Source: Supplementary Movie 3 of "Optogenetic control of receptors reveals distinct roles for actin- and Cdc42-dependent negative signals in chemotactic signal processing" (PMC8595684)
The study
The authors use a light-activated G protein-coupled receptor (zebrafish parapinopsina, coupled to Gi-family G proteins) in human neutrophil-like cells (differentiated PLB-985, an HL-60 subline) to study how receptor input is passed on to the GTPase Cdc42. UV light switches the receptor on; the longer-wavelength light used for imaging switches it off.

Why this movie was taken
Whole populations of cells expressing the receptor and a red/far-red Cdc42 FRET sensor at the plasma membrane (TomKat) were given a single global light pulse at different strengths. Three conditions side by side: No UV, PWR=20 and PWR=100 (relative light intensity). Top row: raw sensor fluorescence (grey). Bottom row: FRET ratio inside cells, colour scale 0.99 (dark blue) to 1.10 (yellow); a higher ratio reports more Cdc42 activity. 20x epifluorescence, about 1.5 s per frame; printed clock from -13.5 to 77.5 s, with time zero the last image before the pulse. Scale bar 75 µm.

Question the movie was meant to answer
What, if anything, happens to the Cdc42 sensor signal over time in each of the three light conditions?

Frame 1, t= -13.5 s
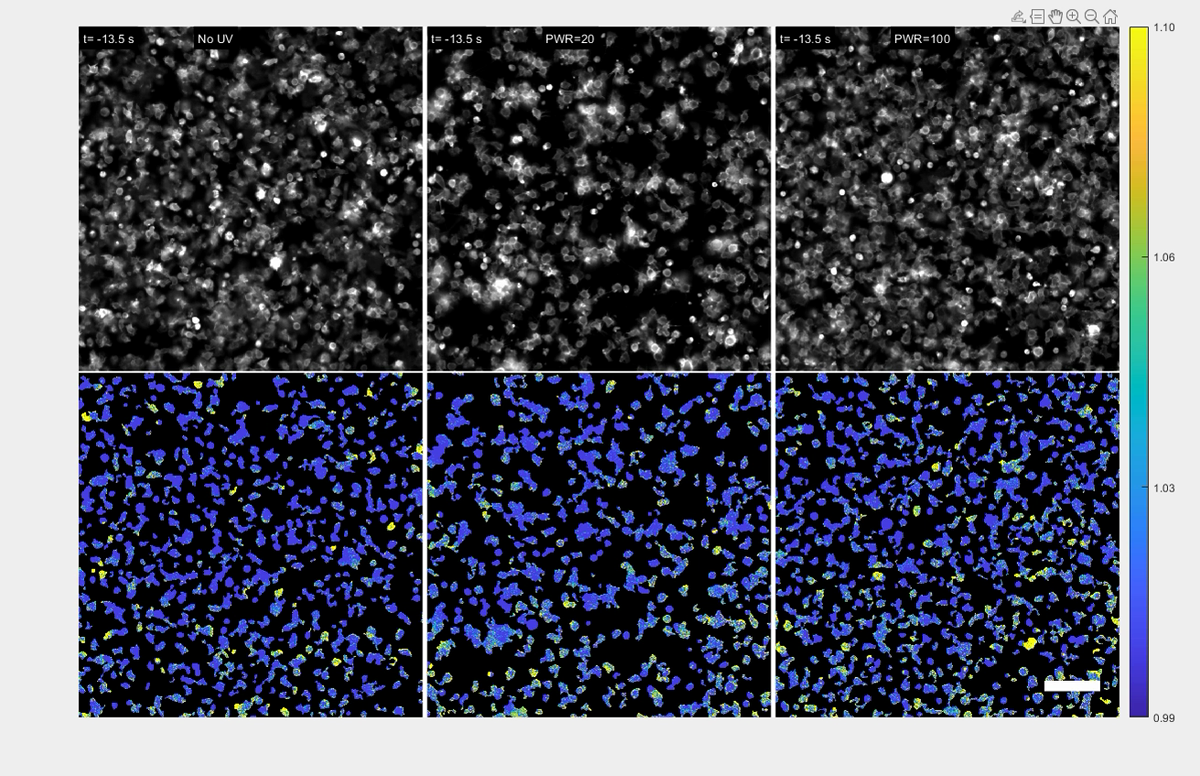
These neutrophil-like cells use Gi-coupled receptors to sense attractant. In neutrophils generally, an active receptor releases Gαi from Gβγ, and Gβγ and its effectors engage exchange factors that load Cdc42 with GTP, while GAPs return it to the GDP form. Cdc42-GTP then helps steer the front through WASP-family proteins and Arp2/3 actin assembly. Here parapinopsina replaces the attractant receptor, so a light pulse sets receptor input without the delays of ligand diffusion and binding. Because the imaging light turns the receptor back off, the input should be brief, and any signal outlasting it would reflect the downstream network. The test is whether Cdc42 activity follows the pulse and scales with its strength.

The cells are now at rest, 13.5 s before time zero. The sensor outlines many of them as rims, as expected for a plasma-membrane reporter, and many are irregular rather than round, so some are probably already polarised. Cdc42 activity is low in most cells of all three populations, with ratios near the bottom of the scale. A scattered minority reads high, perhaps from spontaneous activity or from unhealthy or dim cells; the higher ratios toward one edge of every field probably reflect uneven illumination, so each population is best compared with its own baseline.

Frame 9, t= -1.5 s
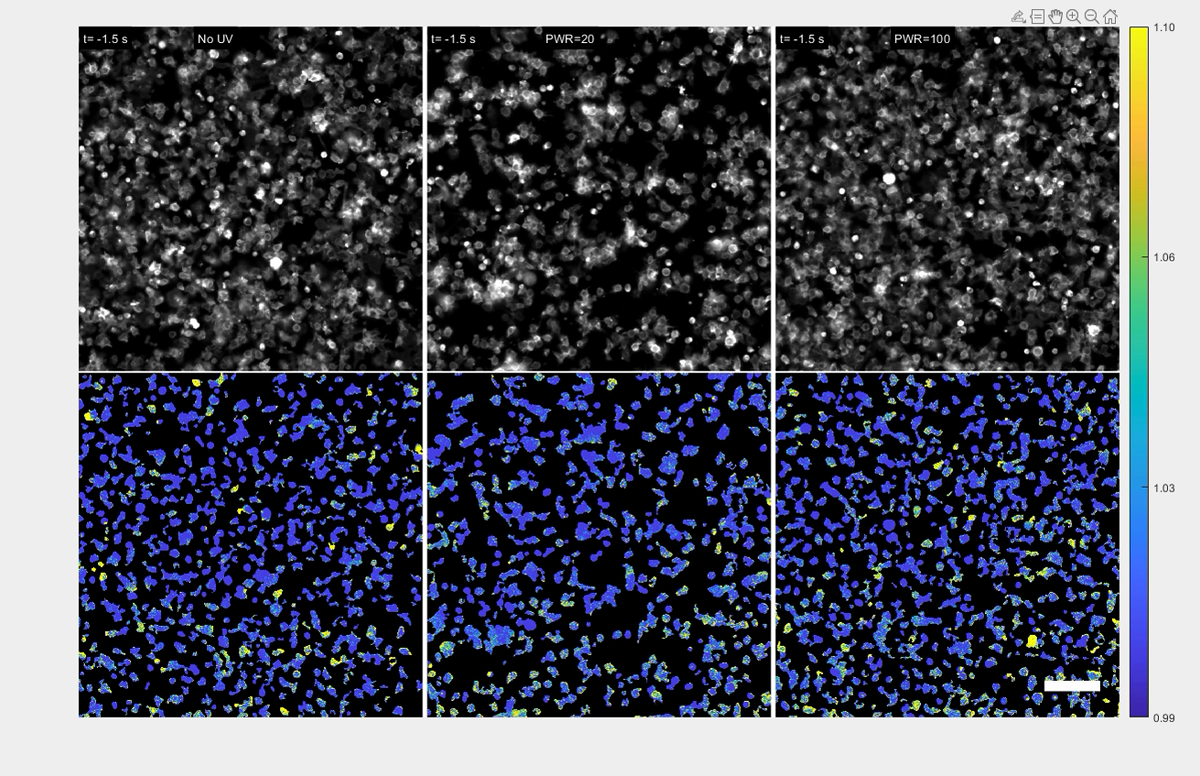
Cdc42 activity holds at its resting level in all three populations through the 12 s before the pulse. Most cells keep their low ratios, with no shared rise or fall, so GTP loading and GAP-driven hydrolysis are probably near balance at the population level. Repeated imaging exposures produce no obvious response either, as expected if that light keeps parapinopsina off, so this stretch can serve as each population's own baseline.

Several of the brightest cells, including a very high one in the PWR=100 population, stay high throughout. That persistence makes brief spontaneous Cdc42 bursts a less likely explanation for them than unhealthy cells or poor sensor signal.

The resting cells are far from still. In all three fields many of them keep extending, retracting and reshaping their outlines from one image to the next, at a steady pace. Their actin machinery is therefore probably already active before any receptor input, and this motion is a second baseline that the pulse could change.

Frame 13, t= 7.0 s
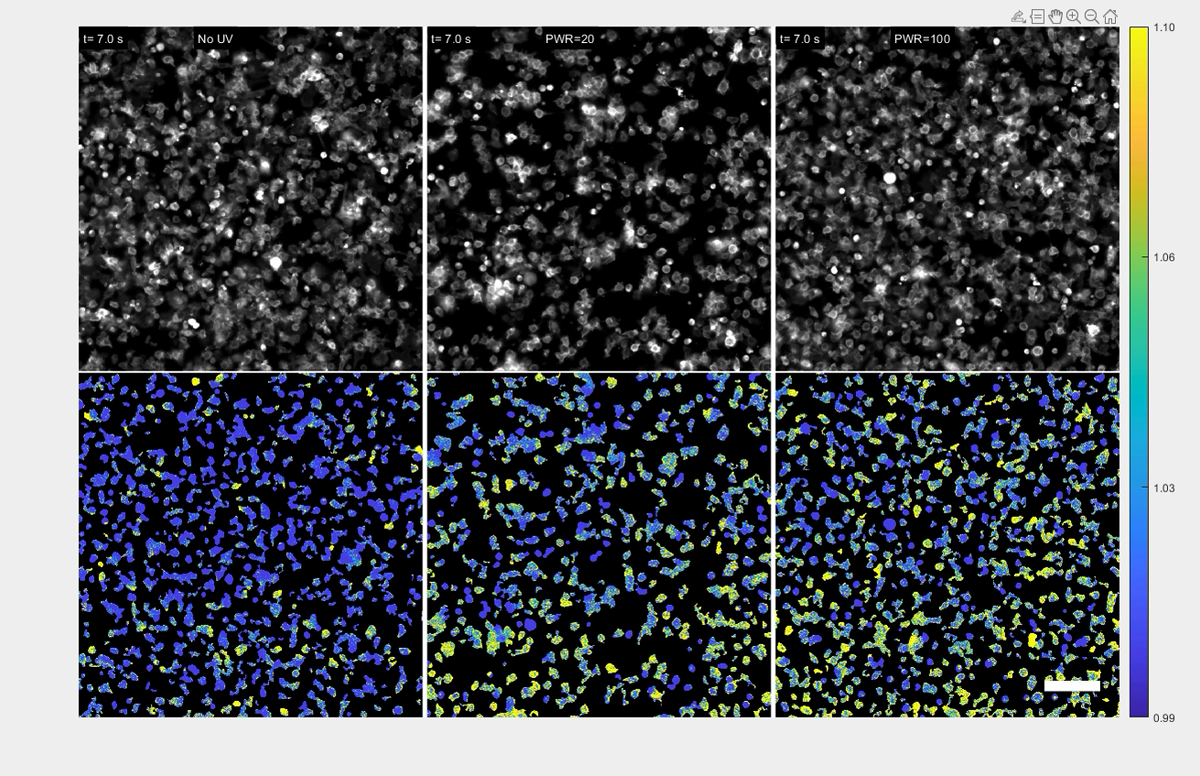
Cdc42 is switching on across both pulsed populations, and the receptor is the likely trigger because the No UV cells barely change. Mean ratios have risen by about 0.01 at 4.0 s, the first image after the pulse, and by about 0.025 at 7.0 s. Gi activation, Gβγ release and exchange-factor engagement therefore together take no more than a few seconds. The continued rise, although imaging light should already be shutting parapinopsina off, suggests that GTP loading still outpaces GAP-driven hydrolysis, perhaps through lingering free Gβγ or active exchange factors.

The two doses are almost indistinguishable so far, with mean rises within about 5% of each other at 7.0 s, so the early rate of Cdc42 loading is probably limited by a step that the weaker pulse already nearly fills. The No UV population also creeps up, by about 0.003. That could be a trace of receptor activation by stray light, or receptor escaping shut-off because imaging paused for 4 s.

About one outlined cell or cell group in five in the pulsed fields does not respond. These are mostly small, compact and round, and their sensor signal is at least as strong as that of responding neighbours, so dim sensor is an unlikely reason. They may lack receptor, be poorly differentiated or be unhealthy. Responding fields are also starting to quiet down, with somewhat less shape change between images than before the pulse.

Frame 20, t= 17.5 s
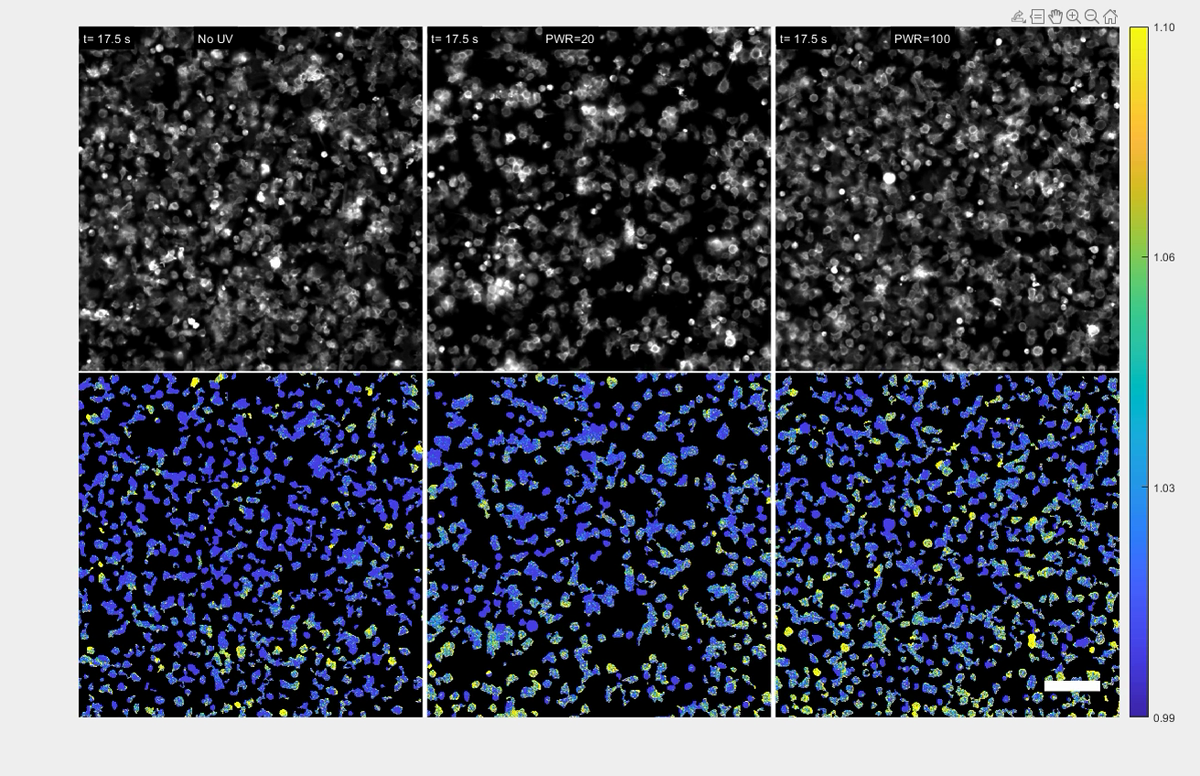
Cdc42 is now switching back off in both pulsed populations, so GTP hydrolysis has overtaken loading. Activity peaks at about 7 to 8.5 s in PWR=20 cells and 8.5 to 10 s in PWR=100 cells, where the mean rise is only about 15% larger. It then falls by half in roughly 5 s at either dose. By 17.5 s about a quarter of the rise remains in PWR=20 cells and a third in PWR=100 cells. No UV cells show a small bump on the same schedule, about an eighth as large, so they are not perfectly flat. Raw sensor fluorescence does not fall with the ratio, so bleaching is an unlikely cause.

The pulsed cells also stop moving. Between about 8.5 and 13 s most adherent cells in both fields almost freeze, with image-to-image change down to half or less of its resting level, while loose round cells still jostle and the No UV cells keep most of their motion. PWR=20 cells resume reshaping by about 16 to 17 s, but PWR=100 cells have only begun to. A uniform input probably activates the whole cell edge at once and so briefly abolishes the local contrast that drives protrusion and retraction; a burst of contractility or membrane tension could do the same.

The decline probably begins upstream: imaging light shuts off parapinopsina, Gαi hydrolyses its GTP and recaptures Gβγ, and exchange-factor drive fades while GAPs keep working. Delayed GAP recruitment or other negative feedback could contribute. Many cells that were already moderately high at rest rise and fall with the rest, so a raised resting ratio does not by itself mark an unresponsive cell.

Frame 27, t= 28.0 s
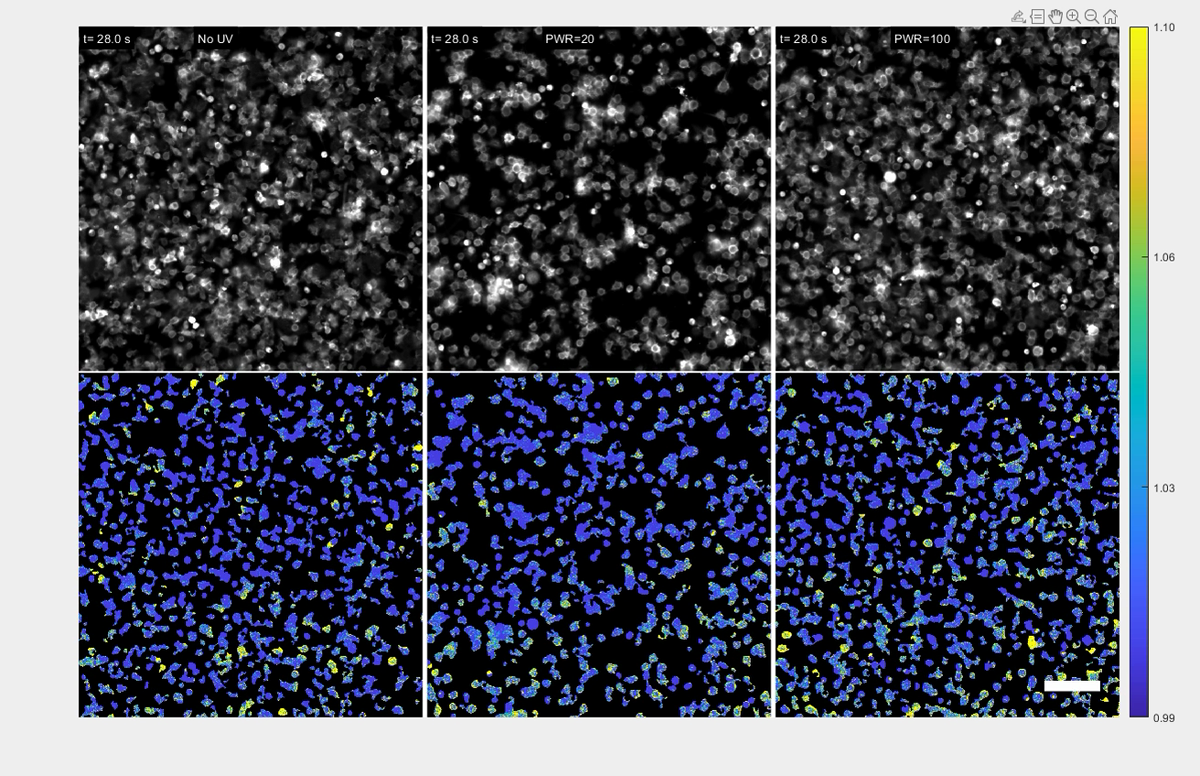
Cdc42 activity is settling back to rest, sooner after the weaker pulse. PWR=20 cells reach their pre-pulse mean ratio at about 26 s. PWR=100 cells still hold about half of their 17.5 s excess at 22 s and keep falling steadily, with roughly 5% of the peak rise left at 28 s. The whole cycle therefore takes less than half a minute at PWR=20 and slightly longer at PWR=100. The two declines run at similar rates, so the stronger pulse seems to act mainly by starting the decay later and from a higher level, rather than by slowing hydrolysis. No UV cells stay very slightly above their starting ratio.

The slowing decline fits GAPs using up the remaining Cdc42-GTP as exchange falls. No sustained high-Cdc42 state appears at the population level, so any positive feedback here is probably too weak to hold Cdc42 on without receptor input.

Cell movement comes back as Cdc42 falls. PWR=100 cells resume reshaping by about 20 s, a few seconds after PWR=20 cells, so the length of the pause also depends on the pulse strength. That timing suggests the machinery driving protrusion and retraction was held in check only while receptor signalling was strong.

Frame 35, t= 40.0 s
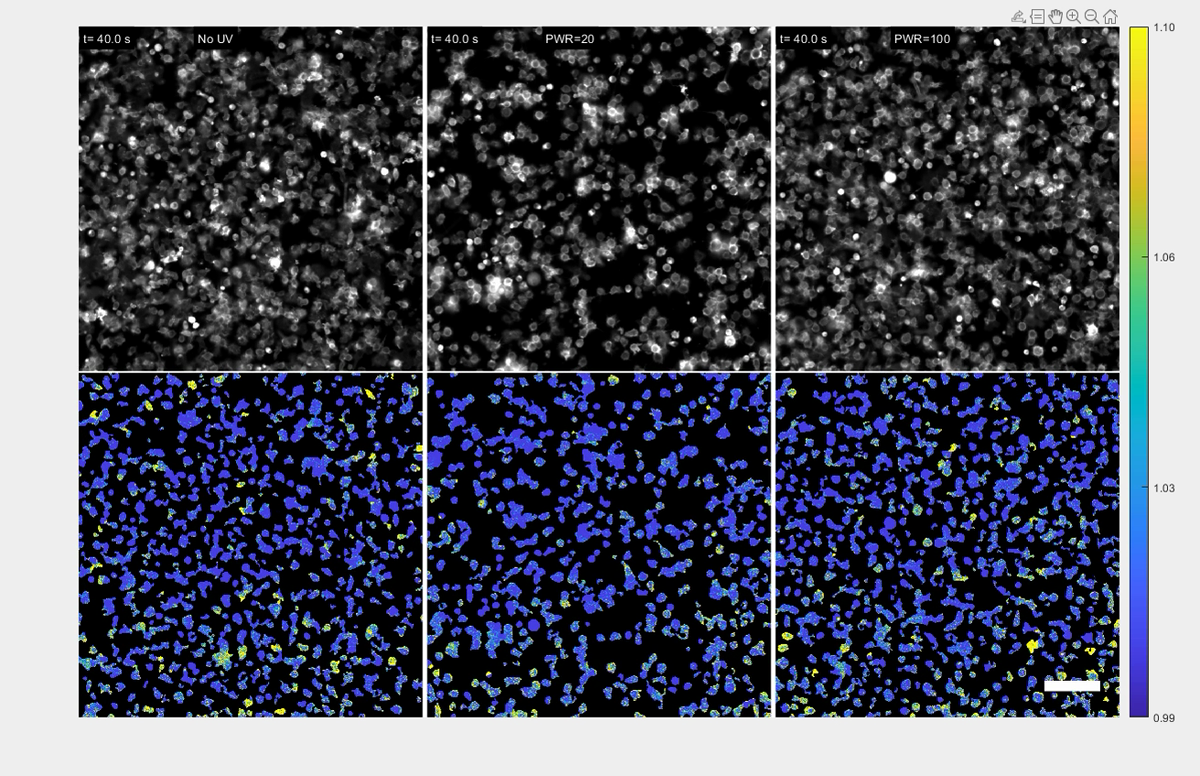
Cdc42 slides slightly below its starting level in both pulsed populations. PWR=20 cells, back at baseline by 28 s, drift lower and level off at about 34 to 35 s, with the mean ratio about 0.002 under its pre-pulse value. PWR=100 cells pass through baseline at about 31 to 32 s and are about 0.0015 under it by 40 s. The dip is less than a tenth of the earlier rise, and too small to judge in any one cell. No UV cells sit slightly above their own baseline over the same time, so a drift shared by all three fields does not explain it.

A receptor that had simply switched off should let Cdc42 return to rest and stop there. The undershoot instead suggests that an inhibitory process started by the pulse outlasts the activation: perhaps GAPs still engaged, exchange factors desensitised, or less exchange factor available at the membrane. In related cells given local receptor input, the rears that responded strongly also showed a negative Cdc42 overshoot after the input ended (PMC8595366).

The dip reaches a similar depth after both pulses, so the inhibition may be close to saturation too. No second rise or shared oscillation appears, and the cells keep reshaping, so low mean Cdc42 does not mean an idle edge.

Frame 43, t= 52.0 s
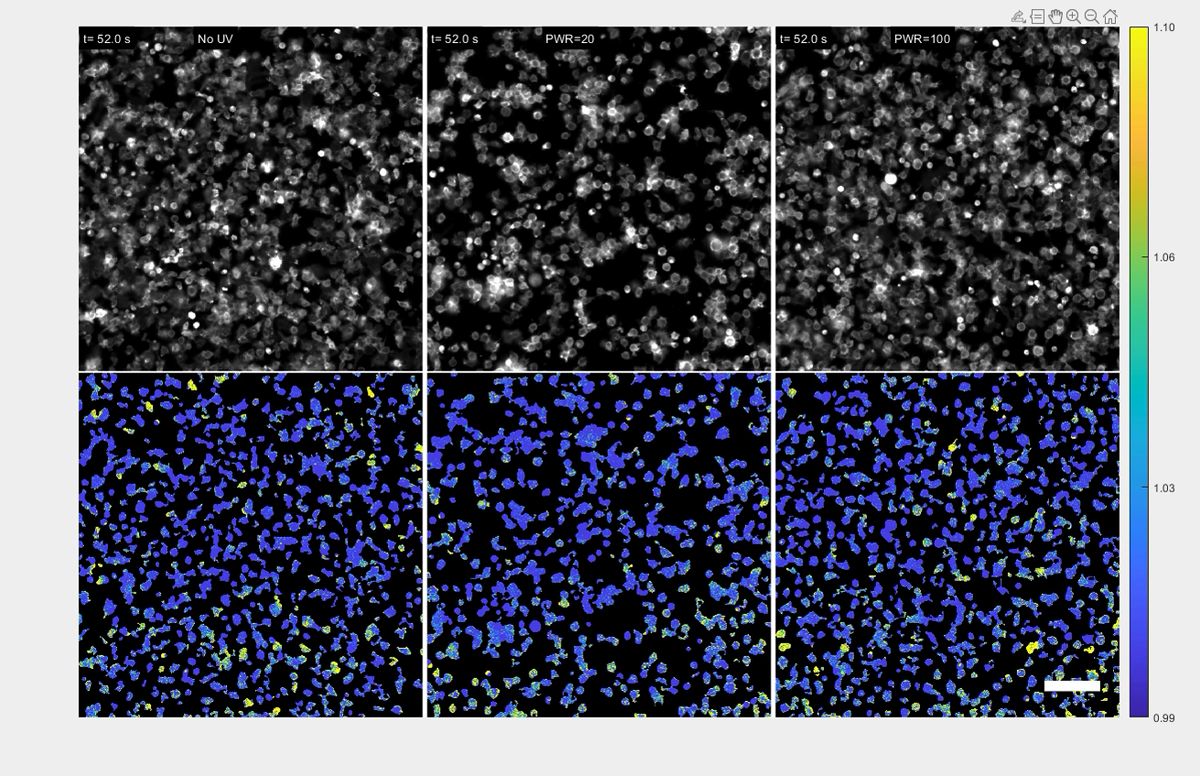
Cdc42 stays slightly below its pre-pulse level in both pulsed populations. The mean ratios of PWR=20 and PWR=100 cells now sit together about 0.002 under baseline, with no rebound and no second rise, while No UV cells remain about 0.001 above theirs. The inhibition thus lasts longer than the activation that came before it, and its depth no longer depends visibly on pulse strength.

A lasting, shallow deficit fits a slowly reversing brake, such as desensitised signalling or lingering GAP recruitment, better than leftover receptor activity, which would push Cdc42 the other way. Only a second pulse would show whether the same brake weakens a new response.

The pulsed cells keep changing shape at a steady pace, though somewhat less than before the pulse. High-ratio patches in clustered No UV cells grow and shrink a little as the outlines change, without a matching change in raw sensor fluorescence, so they are weak evidence for spontaneous activation.

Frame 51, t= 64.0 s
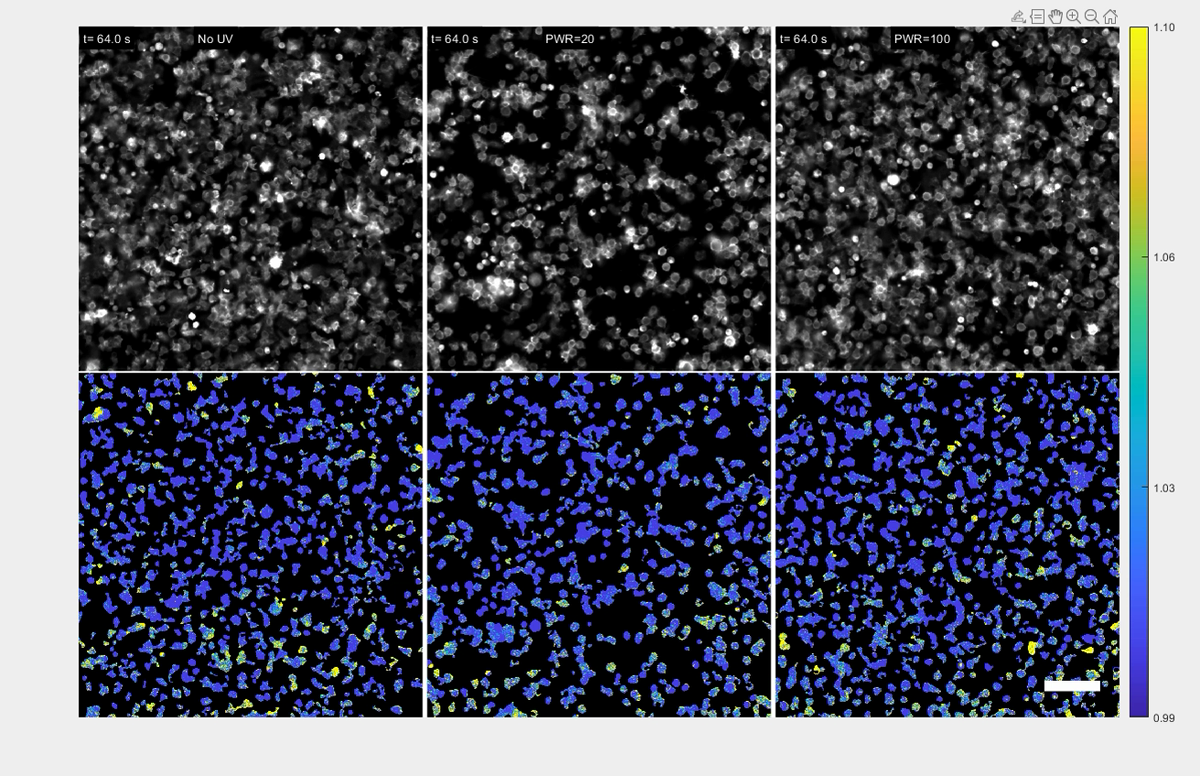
Cdc42 activity holds at the same slightly lowered level in both pulsed populations, now about a minute after the pulse. PWR=20 and PWR=100 cells keep mean ratios about 0.002 below their starting values, and the No UV cells stay about 0.001 above theirs. There is no late second wave of the kind that delayed feedback or attractant released by neighbouring cells might produce.

Imaging light probably continues to hold parapinopsina off, so exchange and GAP-driven hydrolysis seem to have settled at a new, slightly lower balance rather than the original one. The absence of clear recovery over these 12 s points to a slow step, such as receptor or exchange-factor desensitisation, more than to a GAP that would follow Cdc42-GTP within seconds; the movie does not separate these.

Isolated cells that gain or lose a high ratio do so without their neighbours, including in the No UV field. These are more likely changes in cell outline or weak sensor signal than coordinated Cdc42 activation.

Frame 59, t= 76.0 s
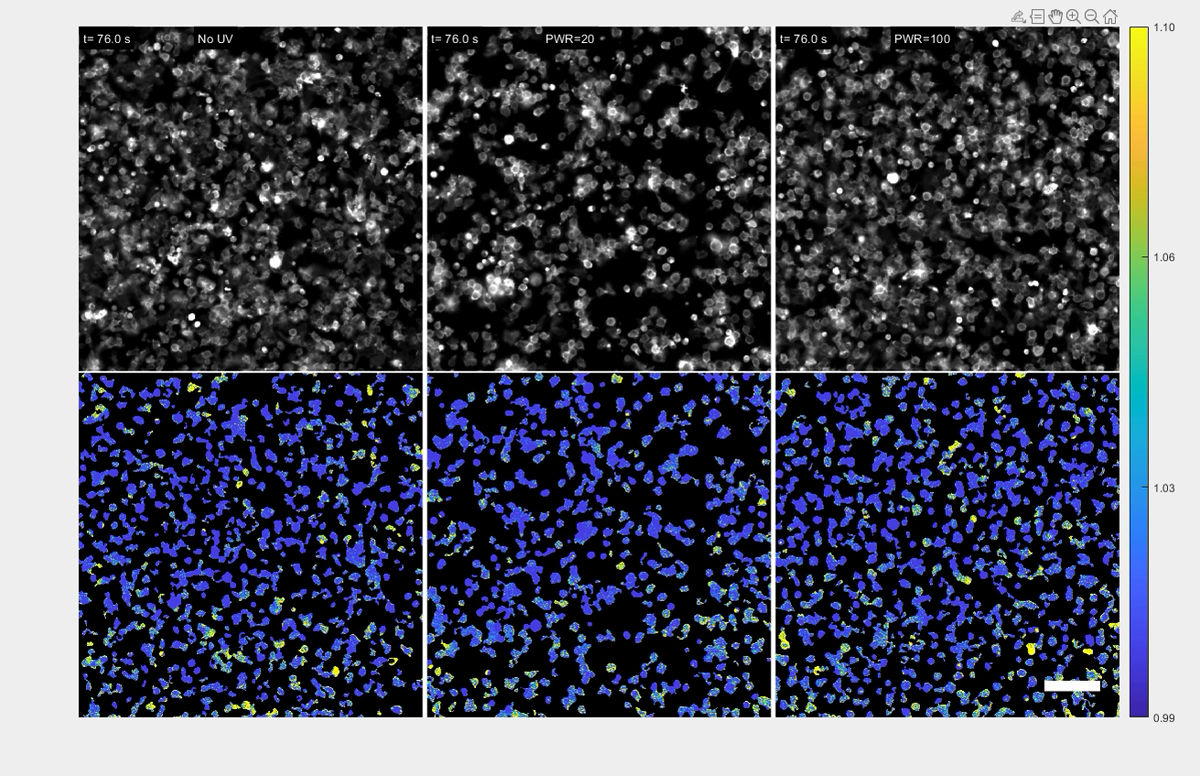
Cdc42 remains slightly below its pre-pulse level in both pulsed populations, though the gap may be starting to close. Their mean ratios creep up by less than 0.001 over this interval, hardly more than image-to-image scatter, so any recovery is slow. No UV cells show no matching fall or shared burst.

Over the whole movie, PWR=20 and PWR=100 cells switch Cdc42 on within seconds, peak at about 8.5 s, cross back through baseline at about 26 and 32 s, and then stay about 0.002 under it. The stronger pulse gives a slightly higher and longer response. Adherent cells nearly stop reshaping while Cdc42 is high, and for longer after the stronger pulse. No UV cells show only a small early bump.

Cdc42 thus follows a brief receptor input without latching on. Imaging light ends that input, so the fall alone does not prove adaptation, but the undershoot argues for an inhibitory process that outlives it. A second pulse would test how much that process limits new signalling. Population-wide averages could still hide local Cdc42 at the fronts of individual cells.

